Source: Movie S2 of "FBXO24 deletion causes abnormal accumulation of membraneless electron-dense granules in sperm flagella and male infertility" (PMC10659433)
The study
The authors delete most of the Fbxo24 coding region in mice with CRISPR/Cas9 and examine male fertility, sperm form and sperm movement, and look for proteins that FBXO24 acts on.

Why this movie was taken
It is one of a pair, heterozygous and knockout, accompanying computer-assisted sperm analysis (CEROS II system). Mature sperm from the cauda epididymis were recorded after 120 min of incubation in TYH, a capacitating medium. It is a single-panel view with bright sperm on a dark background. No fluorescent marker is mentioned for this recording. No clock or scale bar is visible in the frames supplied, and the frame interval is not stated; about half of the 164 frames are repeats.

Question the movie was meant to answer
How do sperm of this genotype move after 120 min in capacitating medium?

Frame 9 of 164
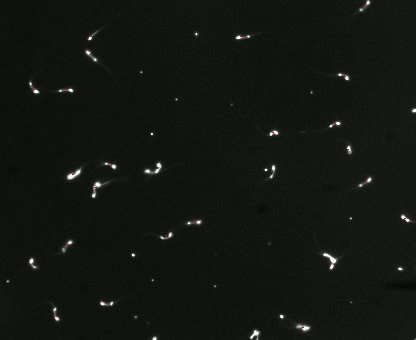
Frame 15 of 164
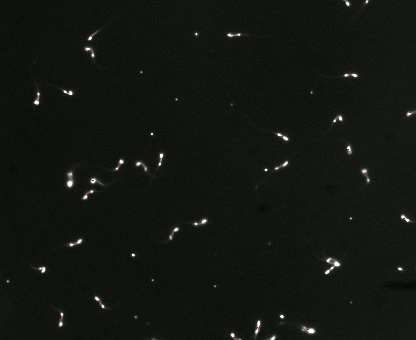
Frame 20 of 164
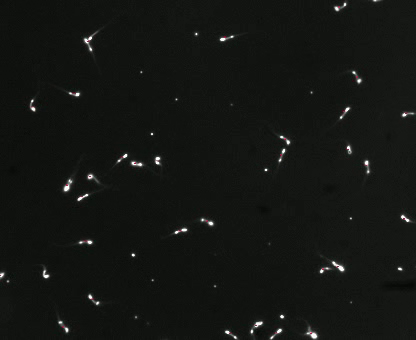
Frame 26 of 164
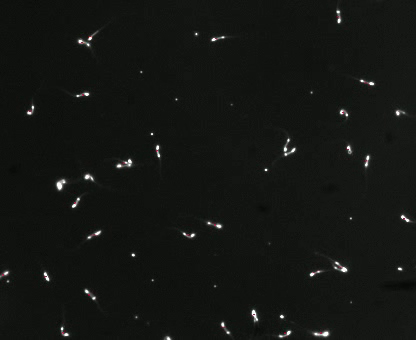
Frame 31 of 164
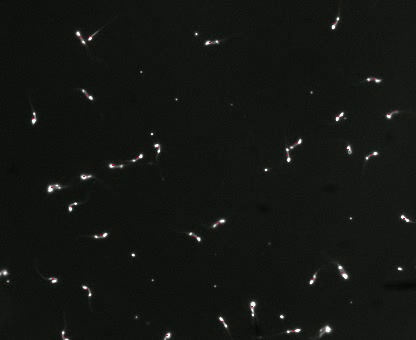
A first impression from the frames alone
Several swimming units carry two midpieces on one broad head region. Seen: each unit is brighter than single sperm and opens from a thick rod into two strands. The left unit shows two end spots side by side (around 35, and 78-79 on replay). The lower-centre and lower-right units show two faint tails. About four such units among roughly thirty is notable. Established: tethered groups of mouse sperm have been described elsewhere (PMC4354980). Inference: head-joined pairs are somewhat favoured, but double-tailed cells from faulty spermatid separation or axoneme duplication would look alike, which matters in a sperm-development mutant study.

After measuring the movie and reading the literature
Four two-tailed units are probably joined sperm pairs
In this mouse sperm recording, which is almost certainly the fertile control and not the mutant, four of about 30 swimming units look like two sperm joined at the head, a behaviour already described for mouse sperm.

The deciding test, counting nuclei, cannot be run on this movie, and its substitute failed: two head lobes turn up in 12 of 168 frames of the suspect units but also in 39 of 988 single-cell frames. So a second head is inferred, not seen.

The observation itself stands. The footage is one 43-frame loop, frames 9-51, so repeats on replay are not independent. In it, four of about 30 moving units (23-31 per frame) form a class of their own. They give about 1.85 times the light of a single sperm, with no overlap between the classes, and have a wider head region. Two separate midpiece ends are resolved in 53 of their 168 frames, against 18 of 988 for single cells. Enlarged frames show two strands opening and closing. The units stay whole while moving about 36-55 pixels. A tighter light measure is less clear-cut, especially for the bottom and lower-centre units, which start at the image edge.

The best reading, at about 85%, is two sperm attached at the head. Chance overlap is unlikely, because the units never part, whereas a real crossing beside one of them does. A folded tail would not add so much light. A single cell with two tails, about 11%, remains possible without nuclear staining. What holds the cells together, and for how long, is untested.

The first reader's concern about a sperm-development mutant largely falls away. This file is almost certainly the heterozygous control: 31 of 37 tracked objects move, against 2 of 57 in the other movie, and Fig. 2D reports about 80% and about 5%. The published image width and an assumed 60 frames per second give single-cell speeds near the plotted control value. The knockout movie has no swimming pair, but almost nothing in it moves, so it cannot test the question.

The source paper does not mention joined sperm in the passages, figures or supplement pages I opened. The behaviour is nevertheless known: mouse cauda sperm attached at the head as duos and trios (PMC4354980), and rare linked sperm in the female tract that were no faster (PMC11584178). These four pairs were no faster either, though four are too few to conclude. All that is added is a count from one field, so the interest is low.

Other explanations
1. One cell with two tails, or conjoined cells from failed spermatid separation or axoneme duplication (about 11%). For: also stable, and two heads were not demonstrated. Against: about 1.85 times light and a wider head region; near-certain control, where Fig. 2C scores nearly all sperm straight. Not excluded without nuclear staining.
2. One folded or hairpin flagellum (about 2%). Against: added light, two midpiece end spots, two faint tails in some frames. For: folded tails do occur in heterozygous stills (Fig. S2D).
3. Chance overlap (about 1%). Against: all four units hold together throughout; a real crossing at the lower-right unit parts by frames 20-28.
4. Artefact such as defocus, compression or overlay dots (about 1%). Against: single cells in the same frames give two distal spots in only 18 of 988 frames.
Separately, a FBXO24 mutant effect is unlikely (about 2%), as the file is almost certainly heterozygous.

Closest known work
Nearest: PMC4354980 (opened), C57BL/6J cauda sperm; a duo attached at the head, tethered to the surface, and a swimming head-attached trio that progressed faster than a single. Same: cell type, apparent head attachment, group swimming. Differs: higher detail, other media; abundance explicitly not quantified; here pairs show no speed gain. Left as new: only a count, four of about 30 moving units in one field.

PMC11584178 (opened): linked mouse sperm in the female tract, three cases in over 100 h, no faster. Same: linkage without speed gain. Differs: in vivo, very rare.

PMC10932545 (passages opened): another Fbxo24 knockout with sheath and head defects; no joined sperm in those passages.

PMC7463926 (abstract only): bovine head-to-head agglutination, said to occur in many mammals. PMC4123693 (abstract only): Peromyscus groups swim straighter, not faster.

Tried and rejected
Two head lobes as proof of two heads: failed its control, 12 of 168 unit-frames against 39 of 988 single frames; withdrawn.

Speed benefit: pair straight-line speed 0.87, 1.30, 1.00, 1.25 px/frame against single median 1.23 (quartiles 0.87-1.37); curvilinear 1.51-2.28 against 2.31. No gain seen, n = 4.

Straighter swimming: straight-line/curvilinear ratio 0.54-0.60 against roughly 0.53 from single medians; too few to claim.

Pair frequency between genotypes: untestable, knockout sperm almost all immotile. Knockout object (207,318): bright, round, drifting; no second midpiece seen.

One search for double-headed or multiflagellated mouse sperm found nothing relevant, which does not show that none is in print.

